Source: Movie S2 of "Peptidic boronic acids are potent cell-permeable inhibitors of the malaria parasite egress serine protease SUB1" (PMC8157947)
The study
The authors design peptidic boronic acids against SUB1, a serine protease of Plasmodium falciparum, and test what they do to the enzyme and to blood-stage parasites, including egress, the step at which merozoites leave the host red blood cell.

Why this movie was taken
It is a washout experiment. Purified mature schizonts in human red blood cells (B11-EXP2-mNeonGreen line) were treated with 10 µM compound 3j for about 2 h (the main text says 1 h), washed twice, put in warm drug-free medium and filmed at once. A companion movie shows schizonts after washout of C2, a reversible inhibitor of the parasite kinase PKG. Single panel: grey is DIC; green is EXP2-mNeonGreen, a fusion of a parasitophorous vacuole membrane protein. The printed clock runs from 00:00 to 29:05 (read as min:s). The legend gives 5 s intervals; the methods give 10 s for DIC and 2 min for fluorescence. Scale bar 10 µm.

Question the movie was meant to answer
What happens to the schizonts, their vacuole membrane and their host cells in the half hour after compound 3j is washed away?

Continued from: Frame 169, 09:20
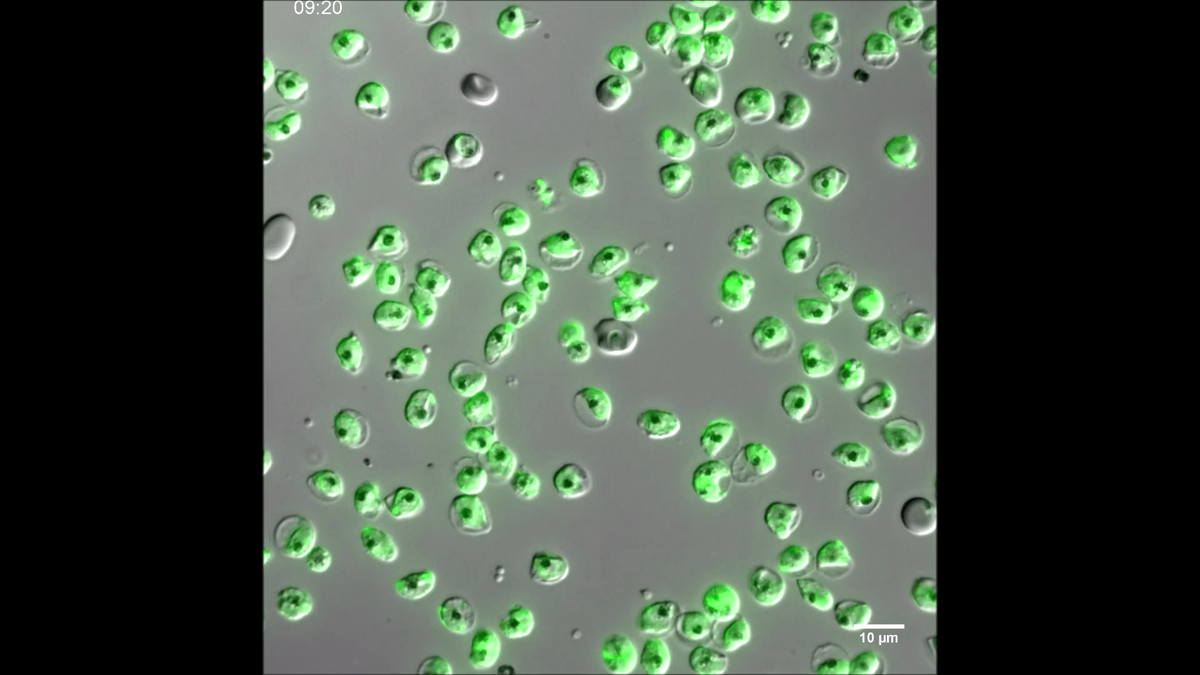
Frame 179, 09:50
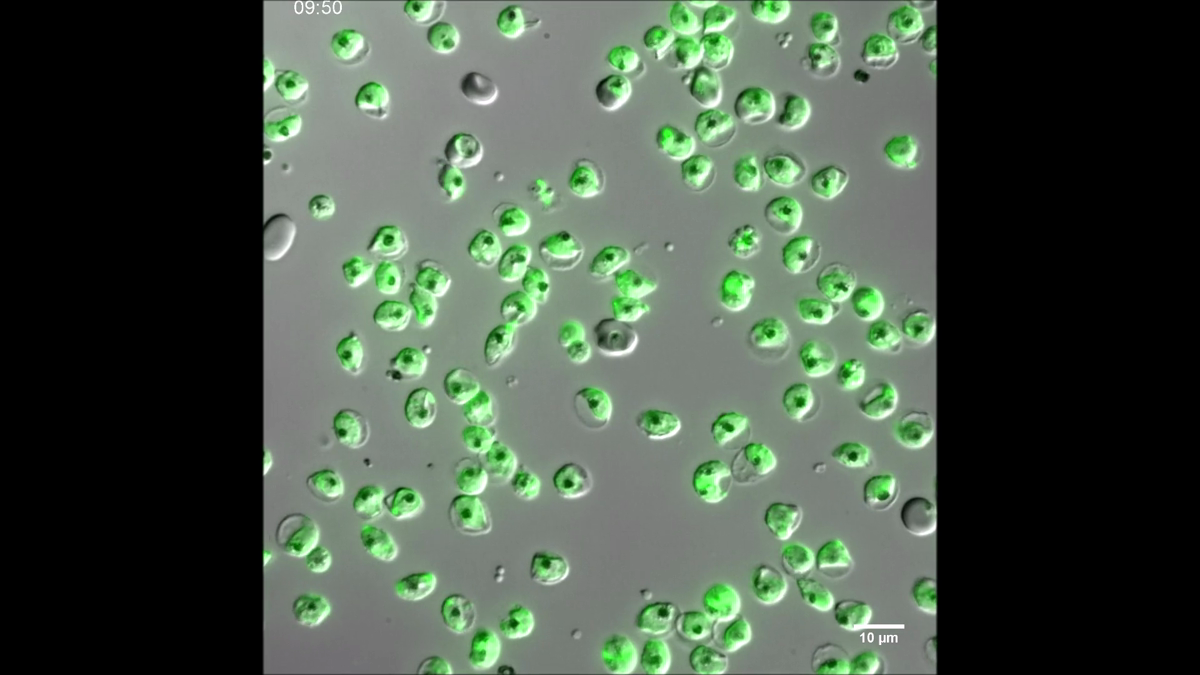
The schizonts remain arrested before egress nearly ten minutes after washout, with no followable rupture in these 30 seconds. The drifting schizont flagged at 09:20 now argues against vacuole loosening: its spread EXP2 signal gathers back into a compact, rounded body beside a clear crescent of host cytoplasm. Its vacuole was probably just seen face-on, because a membrane opened by SUB1 cleavage would not be expected to re-form.

The sharpest change is in a schizont touching a weakly labelled neighbour. Its pale, wide host abruptly narrows to a spindle between 09:30 and 09:35, and the crescent disappears. Host collapse could look similar, but EXP2 and haemozoin stay together and no merozoites spill out, so the flattened cell has probably tipped edge-on. Other moving schizonts broaden and gain crescents, while stationary ones keep their vacuole boundaries. The knobbly cluster stays together. Any SUB1 recovery still falls short of visible vacuole breakdown.

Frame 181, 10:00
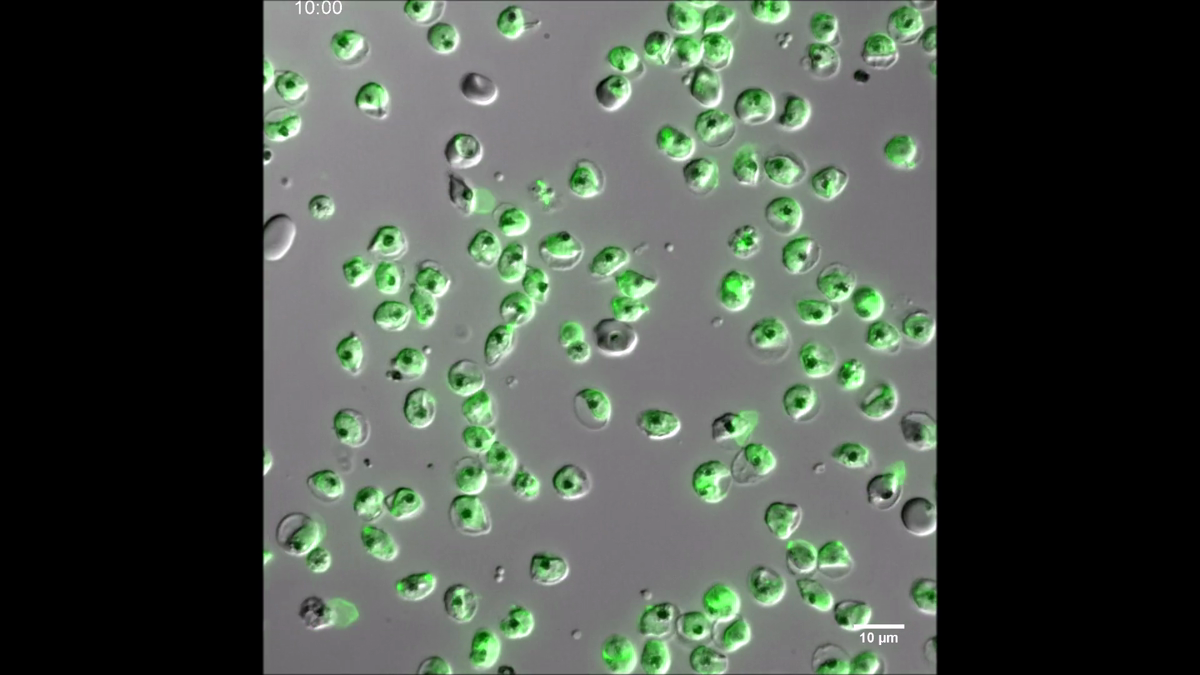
The schizonts show no convincing egress at ten minutes, although several appear to lose their vacuoles at once. EXP2 patches lie beside their hosts in at least four cells, including about 5 µm ahead of a granular schizont, while a host at the field edge looks almost unlabelled. Expelled vacuoles would look like this, but the patches have no matching cell body in DIC, and haemozoin stays within the hosts where it can be seen. The shift affects mainly drifting cells, and patches lie ahead of their hosts. The granular schizont had been advancing only about 0.6 µm per image, so its label has jumped too far for one interval. The recording probably paused here, as at 01:30, with the EXP2 image taken after the pause and the DIC before it. If so, label and host should realign as those cells move on, and the printed clock slightly understates the time since washout.

Without overlying label, the granular schizont shows a lumpy interior, probably packed merozoites still held together rather than scattering.

Stationary schizonts give the more reliable reading: EXP2 still fills the same sharply bounded vacuoles beside host cytoplasm. Any recovered SUB1 activity has not visibly opened them.

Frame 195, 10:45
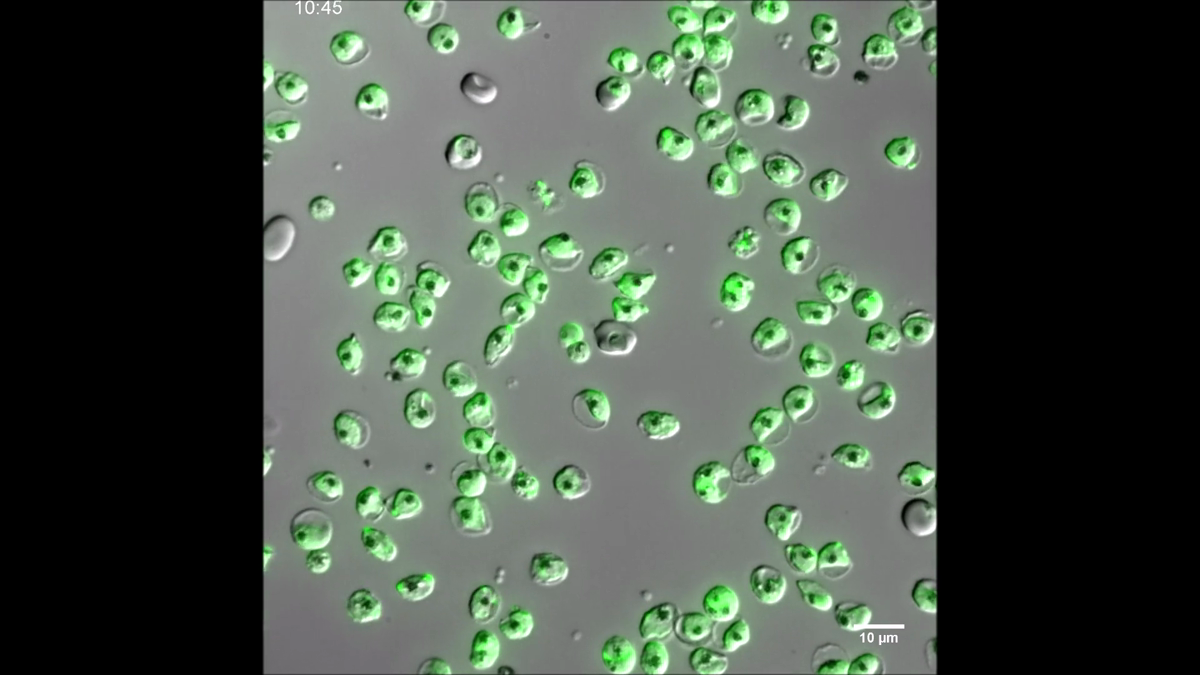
The schizonts remain arrested with both membranes closed, and none visibly ruptures by 10:45. The apparent vacuole losses at 10:00 were false: in the very next image, the drifting hosts sit where their EXP2 patches had been, each with labelled vacuole and haemozoin together inside. That fits EXP2 having been captured after a pause in recording and DIC before it, while the cells drifted.

The realigned cells are informative. The tapered host that seemed to have shed its vacuole is now a broad disc, its compact vacuole beside a wide pale crescent. A second reaches its neighbours and becomes a half-filled disc with a clean vacuole edge. Both probably tipped face-on, the first during the unrecorded pause, and neither has mixed its vacuole contents with host cytoplasm. The granular schizont regains EXP2 over its lumpy interior and drifts on without scattering merozoites.

Stationary vacuoles keep their edges and the knobbly cluster stays together, so any SUB1 freed from 3j has still not visibly opened a vacuole.

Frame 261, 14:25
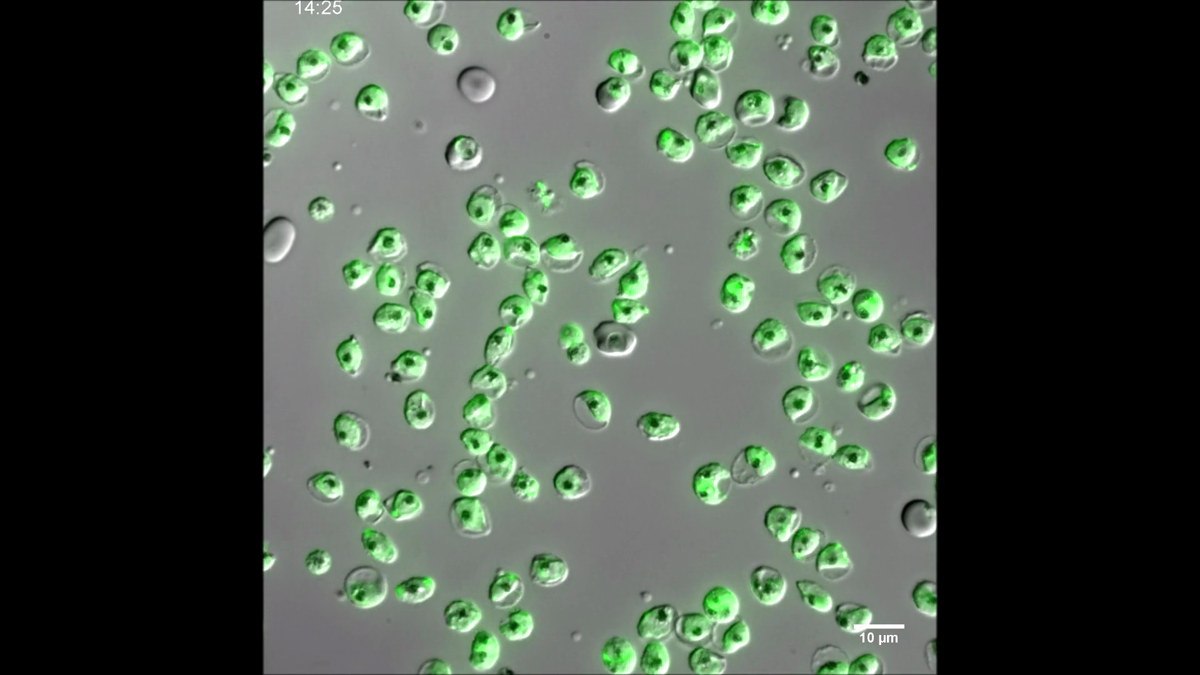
The schizonts remain arrested before egress more than fourteen minutes after washout: I can follow none through rupture, and no fresh merozoites scatter. The contrast with a lifted PKG block is now clear. In the companion C2 movie many schizonts have burst by this time and merozoites litter the field, and in other work most of a C2-released population egresses within about 10 to 20 minutes (PMC8167364). SUB1 therefore probably has not regained enough activity to free these parasites, although the comparison does not exclude 3j toxicity.

One host deserves watching. The large, pale cell carrying its vacuole to one side stays nearly circular as it drifts past its neighbours and its vacuole shifts within the outline. A flattened host should narrow while rolling, so this one may be truly rounded. Its EXP2 signal becomes fainter and more spread, but a tilted or defocused vacuole could do that too, and no merozoites move freely.

A smooth, apparently uninfected red cell also turns from oval to round by 12:35, so such changes need no egress programme. Stationary vacuoles keep their edges, and the knobbly cluster stays together.

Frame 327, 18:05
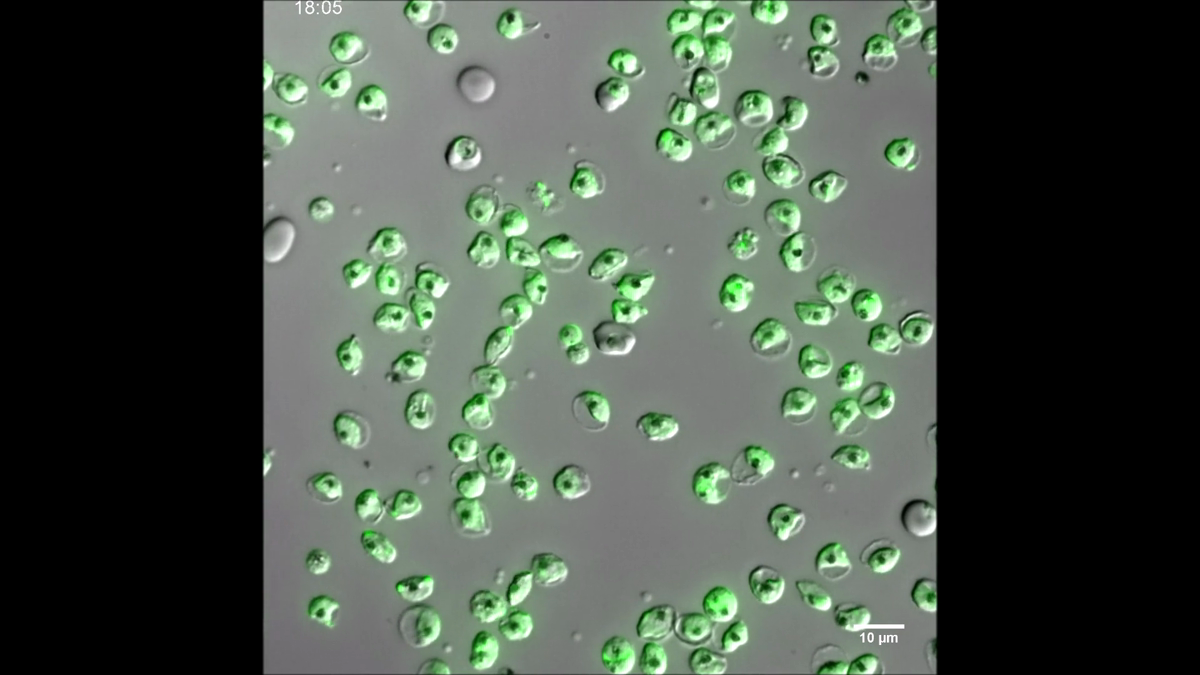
The schizonts remain arrested eighteen minutes after washout: I can follow none through rupture, no merozoites scatter, and stationary vacuoles keep their edges. Any SUB1 freed from 3j still falls short of visibly opening a vacuole.

The large pale host flagged at 14:25 gives the clearest test. It touches a neighbour, drifts around it, and by 18:05 its faint, spread EXP2 has become a compact, half-filling vacuole with a distinct edge against host cytoplasm. The vacuole was therefore probably tilted or out of focus, not breaking down. The host stays nearly circular throughout, so it may be truly rounded, but without vacuole rupture.

Other changes again fit turning: a half-filled disc narrows to a spindle late in the interval, keeping its label, while a drifting oval schizont broadens into a disc with a pale crescent. A notched schizont drifting in touches a small granular body, then leaves; neither breaks up. The knobbly cluster still holds together.

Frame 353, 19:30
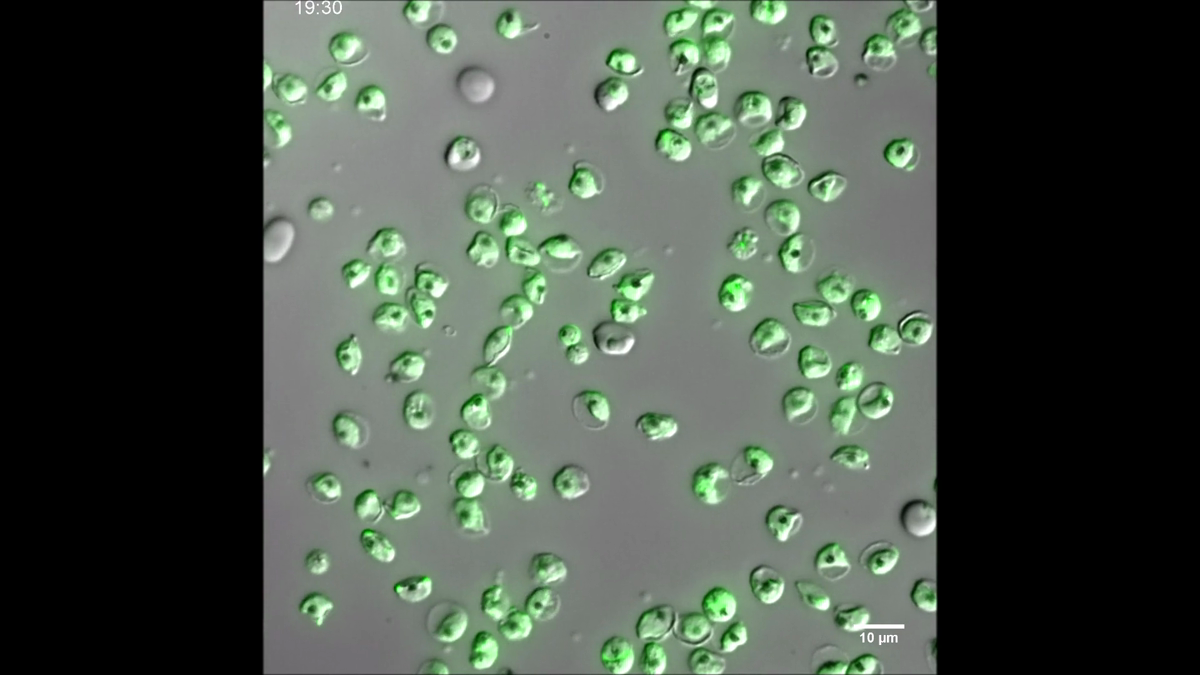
The schizonts remain arrested before egress nineteen and a half minutes after washout: none visibly ruptures, and no fresh merozoites scatter. Stationary vacuoles keep their edges against host cytoplasm, so any SUB1 freed from 3j still has not cleaved enough substrate to open one visibly.

Two neighbouring schizonts change in opposite directions at almost the same time. Between 18:20 and 18:50 a spindle-shaped one broadens into a disc with a clear crescent, while the broad, granular one beside it becomes much narrower. Both keep EXP2 and their contents together, so they are probably flattened cells turning, not one host swelling and another collapsing.

The large pale host drifts on, still nearly circular. Its vacuole shifts inside it but stays compact, with a crescent of cytoplasm alongside. If that host has truly rounded, rounding has not led to vacuole breakdown. The knobbly cluster and ragged remnant stay together, and the loose merozoite-sized bodies were already present.

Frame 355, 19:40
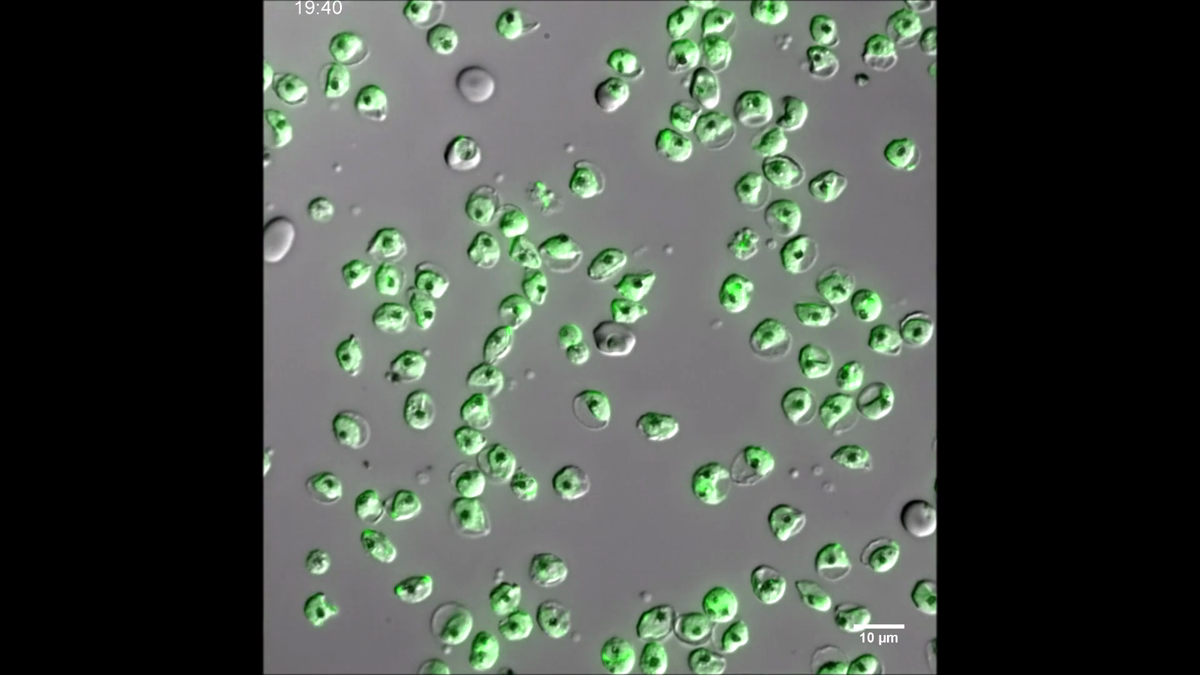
The schizonts remain arrested, with no vacuole opening or merozoite release in these ten seconds. Stationary cells keep sharp vacuole edges against host cytoplasm, so any SUB1 freed from 3j still shows no visible effect.

The field comes into better focus, which probably explains the clearer haemozoin and crisper vacuoles. In the chain of touching cells, one schizont's soft, spread EXP2 signal resolves into a half-filling vacuole with a clean edge. Its vacuole had probably been blurred or tilted rather than loosened, since a ruptured membrane would not be expected to re-form.

A jagged, drifting schizont briefly shows EXP2 beyond its edge at 19:35, but five seconds later the label again fits the cell body, as expected from the DIC–fluorescence timing mismatch rather than membrane escape. Another drifter narrows and loses its crescent without spilling contents, again probably by turning. The knobbly cluster and ragged remnant stay together.

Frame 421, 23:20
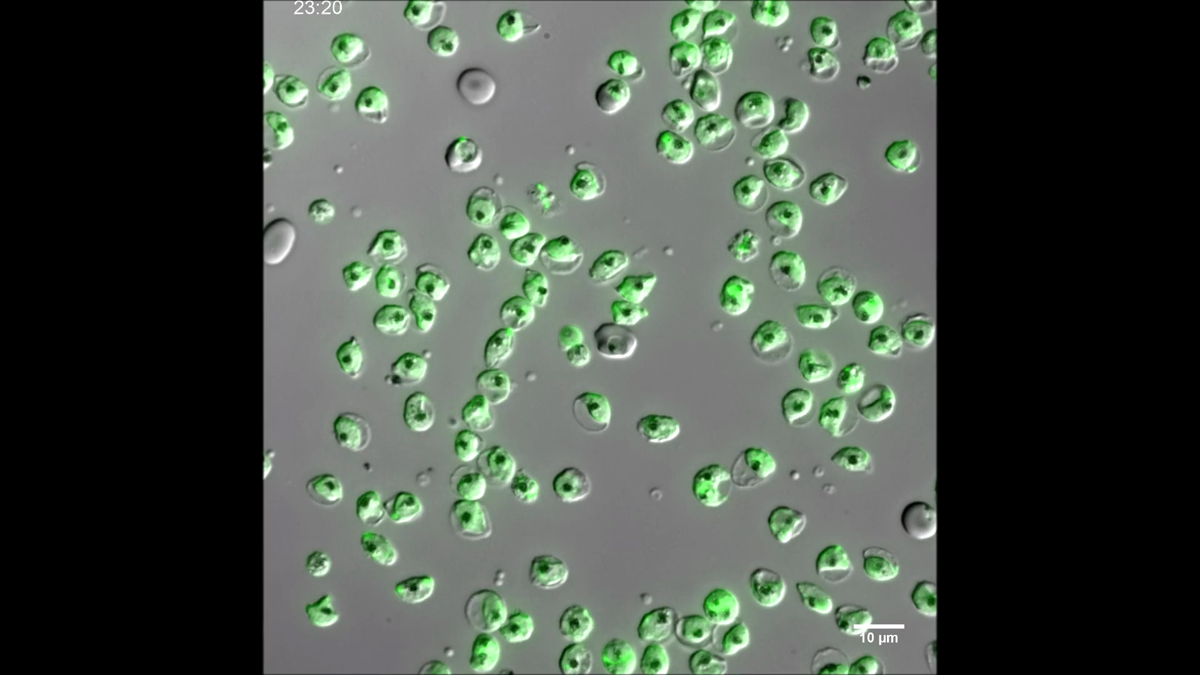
The schizonts remain arrested more than twenty-three minutes after washout: none visibly ruptures, and stationary vacuoles keep their edges against host cytoplasm. An ordinary lag no longer explains this, because in the companion C2 movie almost half of the labelled bodies counted at their peak are gone by about this time. Substantial SUB1 inhibition remains the likeliest reading, although drug toxicity could also hold parasites back.

The large pale host advances and stays nearly circular, its compact vacuole beside a wide crescent. Whatever rounded it has not led to vacuole breakdown. In the chain, two narrow schizonts broaden into discs while another narrows, again probably by turning, since each keeps its label and contents.

One schizont close to a neighbour with a straight-edged vacuole deserves watching, because its half-filling vacuole looks broad and angular. It rocks against its pale crescent, but the vacuole keeps a clean edge and a dark haemozoin cluster, which favours tilt over loosening. A few merozoite-sized bodies newly appear, one drifting away from the chain, but no neighbouring schizont loses its contents, so they are probably loose material arriving in focus.

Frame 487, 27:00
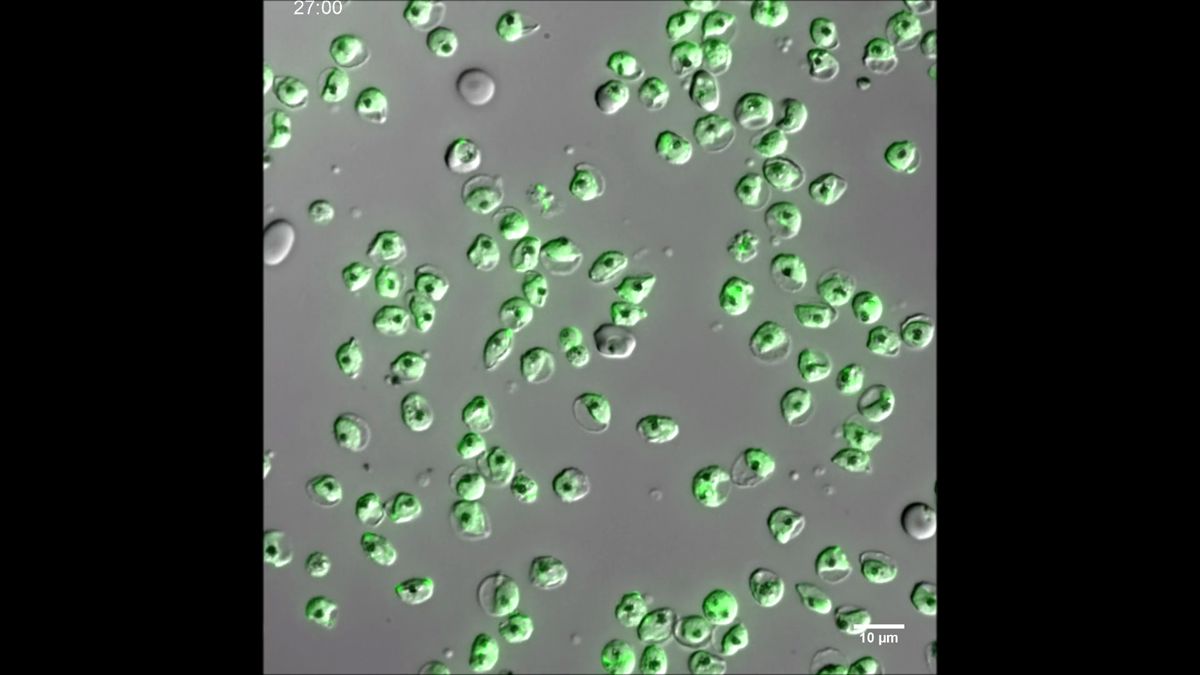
The schizonts remain arrested before egress at 27 minutes: I can follow none through rupture, and stationary vacuoles keep sharp, EXP2-labelled edges against host cytoplasm. Washout has not restored enough SUB1 function to open a vacuole visibly, probably because 3j still occupies the enzyme, though toxicity upstream or downstream of SUB1 could give the same arrest.

One schizont peels away from the chain, pivoting around its spindle-shaped neighbour, and separates by about 26:25 with vacuole and pale crescent both preserved. The merozoite-sized body beside it was already there at 23:20; the two touch and part, so this is not release.

The half-filled schizont watched at 23:20 leaves its earlier position around 24:35 and narrows, settling against a tapered cell by about 25:10. It keeps its label, its dark haemozoin cluster and a thin pale crescent, and spills nothing, so its vacuole was tilting rather than loosening. The knobbly cluster does not scatter.

